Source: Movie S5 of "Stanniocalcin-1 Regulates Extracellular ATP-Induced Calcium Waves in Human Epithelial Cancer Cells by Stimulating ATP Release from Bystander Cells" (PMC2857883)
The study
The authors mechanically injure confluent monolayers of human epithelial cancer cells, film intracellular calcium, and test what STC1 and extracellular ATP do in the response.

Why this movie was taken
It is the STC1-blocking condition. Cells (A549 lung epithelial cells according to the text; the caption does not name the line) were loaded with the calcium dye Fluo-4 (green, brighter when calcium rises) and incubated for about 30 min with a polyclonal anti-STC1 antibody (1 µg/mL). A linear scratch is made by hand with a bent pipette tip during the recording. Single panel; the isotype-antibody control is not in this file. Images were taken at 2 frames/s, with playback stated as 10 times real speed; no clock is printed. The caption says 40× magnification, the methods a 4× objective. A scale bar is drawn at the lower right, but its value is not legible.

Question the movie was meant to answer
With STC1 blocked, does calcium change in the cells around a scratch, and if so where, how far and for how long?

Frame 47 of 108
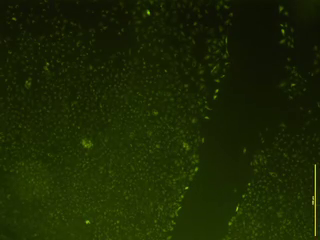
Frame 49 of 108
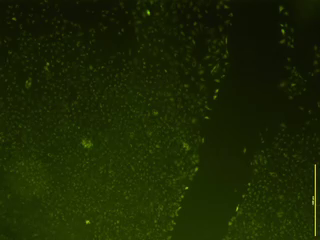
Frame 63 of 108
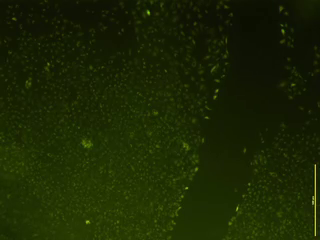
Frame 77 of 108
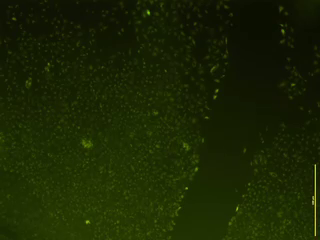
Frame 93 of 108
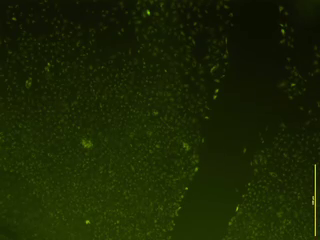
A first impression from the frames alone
Response duration is not graded with distance: long at the edge, short in the next rows, long again at the outer fringe. In the frames, the first-recruited rows lose more than half of their Fluo-4 rise by about 25 s after the cut. The faint, late-lit fringe cells hold or gain slightly for roughly 20-30 s, until the recording ends. A simple diluted messenger pulse would be expected to give weaker and shorter responses farther out. Possible explanations, all inferred: low agonist gives slow, non-desensitising IP3 signalling while high agonist near the wound desensitises P2Y receptors; ATP breakdown products act on other receptors; or these cells extrude calcium more slowly. The notes explain inner decline and outer plateau by a moving pulse, but not why the outer plateau is longer than the inner transient. A slow change of focus in this region could mimic a plateau.

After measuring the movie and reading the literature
Faint outer cells outlast inner wound signal
After one scratch, cells a few rows behind the wound lost their calcium signal quickly while fainter, later-responding cells farther out mostly kept theirs until filming stopped; the cause was not tested.

Broken cells at a scratch release ATP and their neighbours answer with a calcium rise. The reader saw three zones in this STC1-blocked movie: long signals at the edge, short ones just behind, long again in a faint outer fringe. No mechanism could be tested on these files, and the paper's uniform-ATP traces show no faster decay at high dose over 25 s.

The outer part holds in the upper sheet. Only 1 of 19 fringe cells (34-70 pixels) half-decayed, against 28 of 30 closer in. Twenty seconds after half-rise the fringe keeps 0.90 of its peak and the next rows 0.34; raw intensity agrees. The edge part is soft: 0.69, but only if cells already lit at frame 14 are counted; edge cells that light later decay like their neighbours.

The fringe is faint, about 4.5 grey levels. The inverted movie gives no fringe cells, pre-existing spots do not brighten together, refresh frames of the compressed file keep the plateau, and 5 of 6 equally weak lower-sheet cells do decay. Beyond 100 pixels, 4 of 7 cells decay.

Across nine sheets in four movies the fringe outlasts the next rows by both measures in five, including both untreated A549 sheets, so STC1 blocking is not needed. One sheet is opposite, and the two PC3 sheets and the lower sheet are unclear. A longer edge holds by both measures in two of nine, and the full three-zone pattern in one: this sheet. In raw intensity the edge is shorter in three sheets.

The reader's puzzle rests partly on a wrong expectation. A spreading pulse weakens outward but also lengthens. With an inferred pixel size and ordinary diffusion constants, ATP at the fringe should still be rising or flat when filming stops. Diffusion alone does not make the next rows end below the fringe; adaptation or store emptying in calcium-free buffer could. That is inference, as is damage at the edge.

The paper plots front distance and intensity beside the cut (Fig. 6), not duration against distance; Figs 2, 3, 5 and 7 were not opened. The nearest opened study, of scratched urothelium, finds longer signals near the wound and shorter ones far away; astrocytes likewise, while corneal cells show more oscillations in farther rows. What remains new is a faint A549 fringe outlasting the rows inside it: real in this sheet, uneven elsewhere, cause unknown. Minutes of uncompressed recording with low and high uniform ATP would test it.

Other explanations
1. Low ATP gives slow non-desensitising signalling, high ATP desensitises P2Y (reader's idea): overlaps with adaptation; untested here and not supported by Fig. 4C; about 15% as the dominant cause.
2. Truncation, peak-picking and low signal: reduced by the fixed window, sign-flipped control and weak lower-sheet cells that decay, not abolished; about 15%.
3. Codec holding values: real in the file, but refresh frames alone keep the effect; about 5%.
4. Focus or haze clearing: not supported in the fringe, possible in the far-top strip where pre-existing spots rise 1.2-1.3 fold; about 5%.
5. Local-contrast artefact when neighbours light: S5 upper agrees in raw intensity, so unlikely there; it can explain the edge gap in S1, which vanishes in raw (p=0.36 and 0.15).
6. ATP breakdown products or slower calcium extrusion in outer cells: untested; about 10%.

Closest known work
Nearest: PMC4387530 (opened, passages): scratch-wounded human urothelium, FWHM plotted against distance. Same measurement, opposite outer trend: within about 100 um up to 5 min, farther about 1 min. Edge persistence agrees. Left as new: an outer fringe that outlasts the next rows, in A549, over less than a minute. Their minutes-long recording could differ because of duration alone.
PMC5640625 (opened, passages): astrocytes, persistent proximal and transient distal calcium, distal part by ATP diffusion; opposite order.
PMC6409003 (opened, passages): corneal endothelium by cell row; oscillation peaks rise to rows 7-10 and again beyond row 10, tentatively linked to falling ATP. Outer cells signal more, but peaks, not a plateau.
PMC5982755 (opened, passages): breast cells, persistent calcium at the wound edge needing external calcium; matches only the edge part.
PMC5979391 and PMC8248741 (search openings only): ATP above 100 uM desensitises P2Y2 in alveolar cells; P2 response signatures change with dose. Plausibility only.

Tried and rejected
Baseline from frames 14-16 alone (hides edge cells already lit; replaced by the larger of pre-cut and post-cut, pre-cut only at the edge). Counting the 70-130 px top strip as fringe (early onset, pre-existing spots rise together; 4 of 7 cells at 100-150 px decay). Unwindowed end/peak as main measure (biased by late onset). Local contrast alone in S1 (edge gap vanishes in raw). Noise, drift, focus and codec hold as full explanations. Pure diffusion without adaptation. STC1 block as the cause: the fringe effect also appears in untreated S1. My earlier wording that S1 shows the full pattern and PC3 shows none was too strong: S1 has it by local contrast only, and S3 right has a small fringe effect by local contrast.

